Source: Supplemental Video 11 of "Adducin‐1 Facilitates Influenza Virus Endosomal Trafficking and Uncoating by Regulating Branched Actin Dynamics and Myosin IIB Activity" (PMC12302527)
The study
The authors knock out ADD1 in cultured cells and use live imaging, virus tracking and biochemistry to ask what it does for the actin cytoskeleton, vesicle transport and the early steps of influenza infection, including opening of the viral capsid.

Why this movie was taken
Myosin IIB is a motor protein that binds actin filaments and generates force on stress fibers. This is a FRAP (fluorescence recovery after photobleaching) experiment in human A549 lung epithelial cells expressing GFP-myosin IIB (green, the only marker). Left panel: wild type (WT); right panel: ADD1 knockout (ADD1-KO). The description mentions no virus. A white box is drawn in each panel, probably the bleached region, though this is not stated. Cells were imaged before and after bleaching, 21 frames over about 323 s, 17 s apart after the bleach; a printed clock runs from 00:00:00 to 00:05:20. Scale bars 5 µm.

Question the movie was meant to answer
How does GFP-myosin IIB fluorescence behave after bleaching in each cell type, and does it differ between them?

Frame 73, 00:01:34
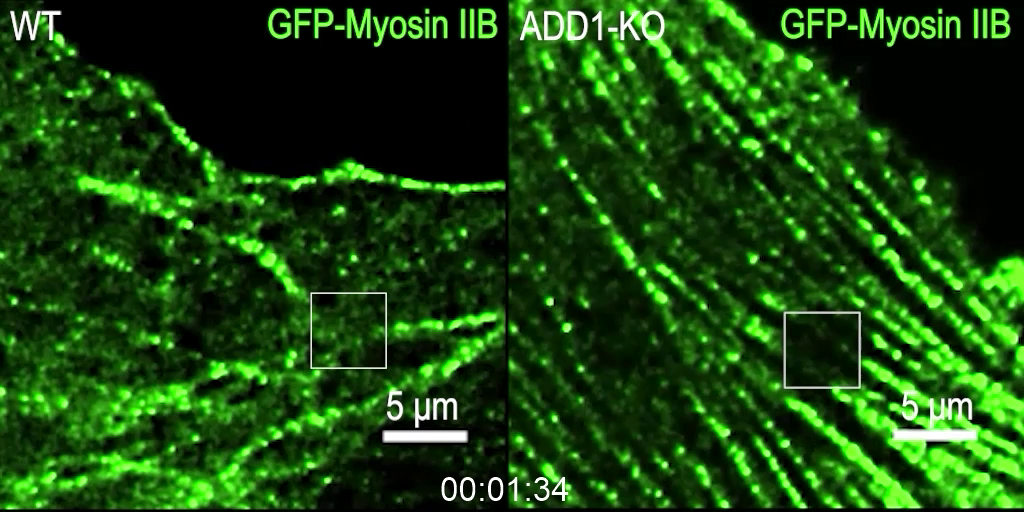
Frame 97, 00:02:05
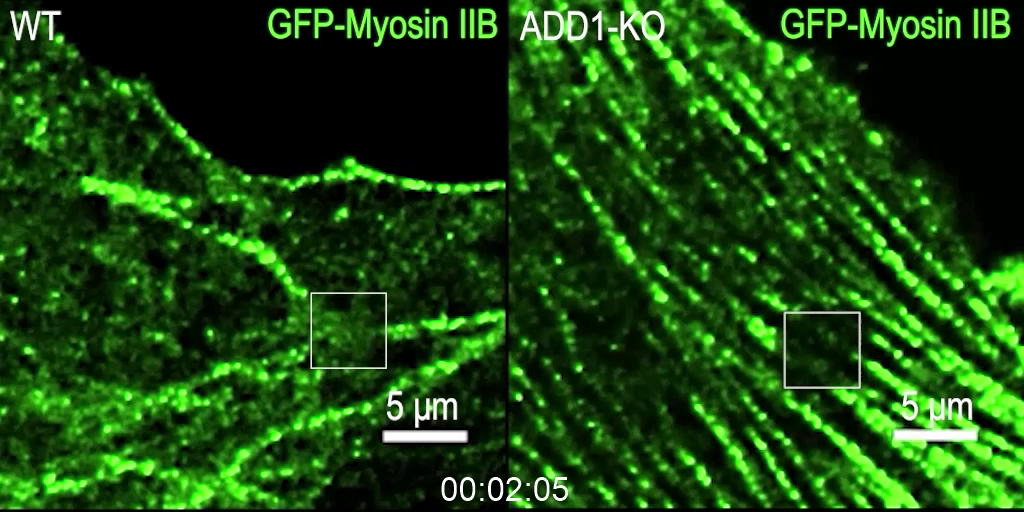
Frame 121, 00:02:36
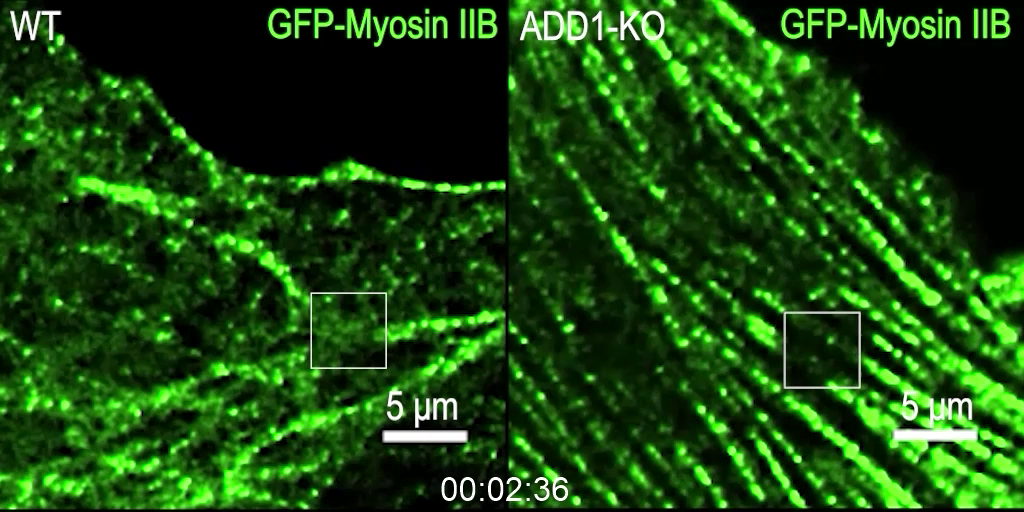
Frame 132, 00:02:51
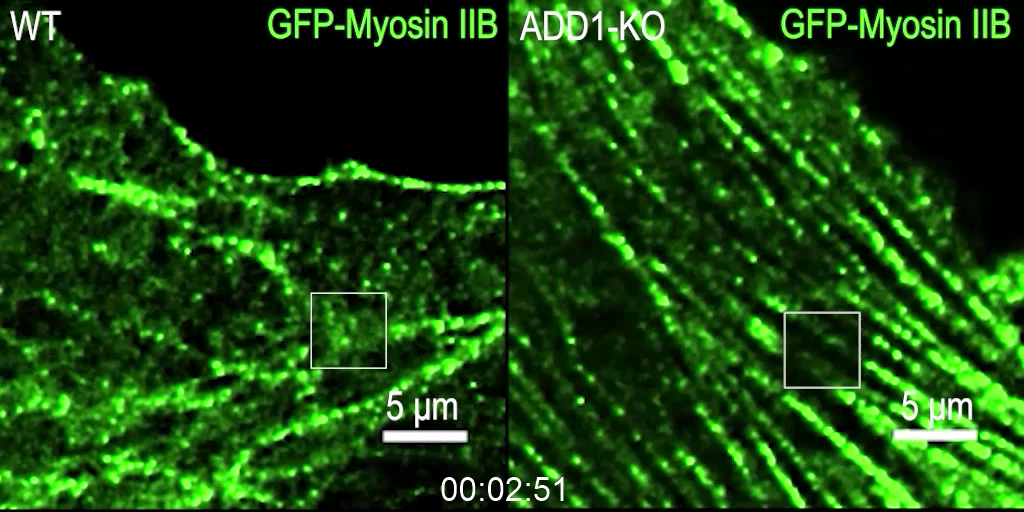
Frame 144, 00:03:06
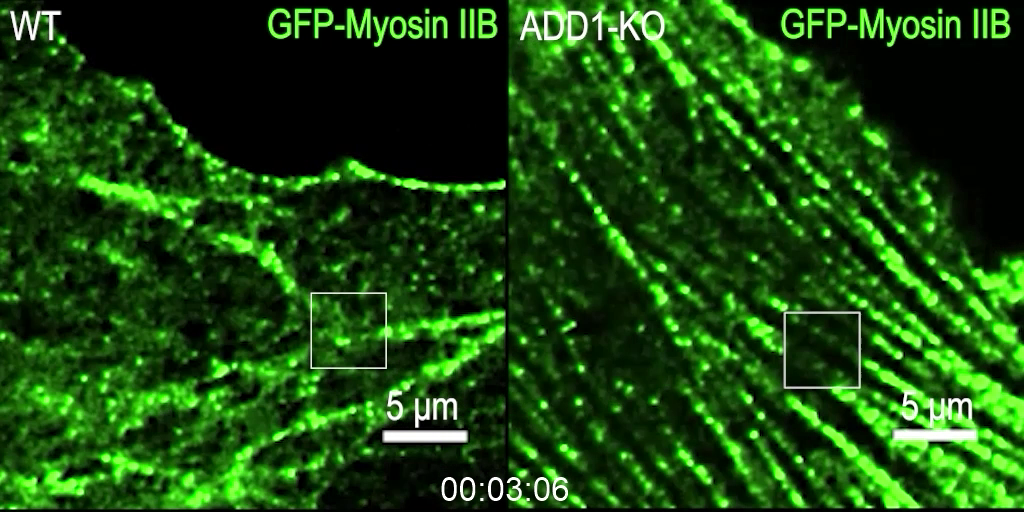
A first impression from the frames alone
Wild-type myosin refills the patch in the wrong places, with off-bundle areas ending brighter than before bleaching. Seen: total signal nearly returns, but the old bundle path recovers only about 60% while areas beside it become about twice as bright as before, in grainy haze, specks and short strands. No continuous beaded row rebuilds. Established: simple exchange at steady state should restore the original pattern and not exceed it. Inference: this is reorganization as well as exchange, so the whole-box curve overstates turnover on the bundle. A loose junction may be dissolving into a contractile meshwork. Thickness, focus and clipping of the original bright beads could contribute.

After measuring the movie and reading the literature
Bleached myosin patch refills unevenly as cell rearranges
In the one normal cell shown, a bleached patch of myosin regains its total brightness with less on the old fiber and more beside it, but unbleached parts of the same cell also shift signal from bright to dim places over the same five minutes, so most of the surprise is ordinary remodelling, slow exchange and display processing.

Untested first: there are no raw data, no actin channel, no second WT cell and no unbleached junction of matching shape. Everything concerns one WT box and one KO box.

If fresh myosin simply exchanges onto an unchanged fiber, the old pattern should return. In the wild-type box it does so only partly. The whole box returns to 0.95 of its pre-bleach display value, the old bright area to 0.71 and the ground beside it to 1.69. The overshoot begins near frame 132, not 61, is strongest on the left where fibers met, and on the right a row partly returns. The one knockout box keeps its pattern: bundles 0.33, ground 0.92.

The sizes are soft. A fifth of the bundle pixels are clipped before bleaching, so true bundle recovery is lower; black is probably cut, and an inferred offset brings the ground rise to about 1.4. There is one pre-bleach image.

Unbleached cytoplasm of the same cell is the best available control. Dim places brighten and bright places fade there too. Matched boxes have a median off ratio of 1.40, and 7 of 59 overlapping boxes equal or exceed the bleached one. Those seven lie in about two places, six of them in one area, so rises this large are not universal. Relative to the controls the box is 1.21 off and 0.80 on. The reader's refutation, equal rises throughout, is therefore met only in part. No control had so low a bundle value, but slow exchange explains that, and partial recovery is ordinary (NM-IIA in stress fibers regained 37% by 290 s).

My reading, about 0.7, is incomplete exchange plus ongoing rearrangement. The unbleached stub thickens and shifts and the arc end dims. A dissolving junction or a contractile mesh remains untested.

The warning about whole-box curves survives weakly. The gap between whole and bundle is 0.24, but 19% of unbleached boxes have as large a gap, and after control correction it is 0.90 against 0.80. I cannot say whether the published difference is affected. Fig. 7j shows this cell; Fig. 7k averages three cells per genotype, about 84% against 72%, without a bundle/ground split, and the displayed knockout, about 40%, does not match its plotted mean. That pattern motion over minutes distorts stress-fiber FRAP is already published for actin. A real but modest single-cell case of a known kind.

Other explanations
Weights overlap and do not sum to one. 
1) Exchange alone at steady state, 0.1: fits bundle slower than ground (KO on 0.33, off 0.92, correlation 0.87) but cannot lift WT ground above pre-bleach without pattern change. 
2) Local spreading or dissolving of the junction beyond the cell's background remodelling, 0.2: for, off 1.21 times the control median, left-corner spread, arc end dimming; against, partial return of the right row and unbleached areas with off 2.0-2.2. A contractile meshwork is untested. 
3) Bleach damage or repair, 0.05-0.1: late onset and similar rises elsewhere speak against; no geometry-matched unbleached junction exists. 
4) Focus or thickness contribution, 0.15: field mean rises about 9-15% (67 to 73-77), but bright pixels fall while dim rise, so not a uniform gain. 
5) Sharpening halo, 0.1: pre-bleach ground is 45 at 6-12 px, 45 at 12-20, 35 beyond 20, so no dark halo. 
6) Displacement contribution, 0.3: frame drift is at most about 2 px; best pattern alignment (1, 8 px, at the search limit) gives on 0.76, off 1.42, so it explains part.

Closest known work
Nearest, PMC9639824 (opened): FRAP models assume a spatially fixed equilibrium, but over minutes stress-fiber advection shifts the pattern and contributes to region-mean recovery. Same principle as the first reader's warning; differs in beta-actin, A7r5 cells, single fibers, mainly axial shift. Left as new: only a single example with myosin IIB at a bundle junction, redistributing sideways. 
PMC13296757 (opened): stress-fiber FRAP of GFP-NM-IIA in U2OS, 36.8 +/- 16.0% at 290 s; incomplete fiber recovery on this timescale is ordinary; different isoform and cell. 
PMC7877910 (opened): myosin pulses turn cortical meshwork into bundles, some transient; related remodelling in the opposite direction. 
PMC4559901, PMC13031461 (not opened; search results): isoform mechanics; filament dynamics review.

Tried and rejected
Whether the whole-box curve specially misleads: whole minus on gap is 0.24 in the box, but unbleached boxes have 0.06-0.31 (median 0.15), 19% at least as large; after dividing by control medians, whole is 0.90 and on 0.80. This weakens the warning. Black offset of 0-50 lowers off from 1.69 to 1.33 without erasing it; threshold changes, halo rings, shifts and drift also do not erase it. A kymograph showed no clear front from the right stub. First box coordinates were too low; those box numbers were discarded. The rings in a check included line-edge mask pixels; checks use a box inside the line. Paper text and Fig. 7 were opened alongside the first pixel calls, not strictly after.

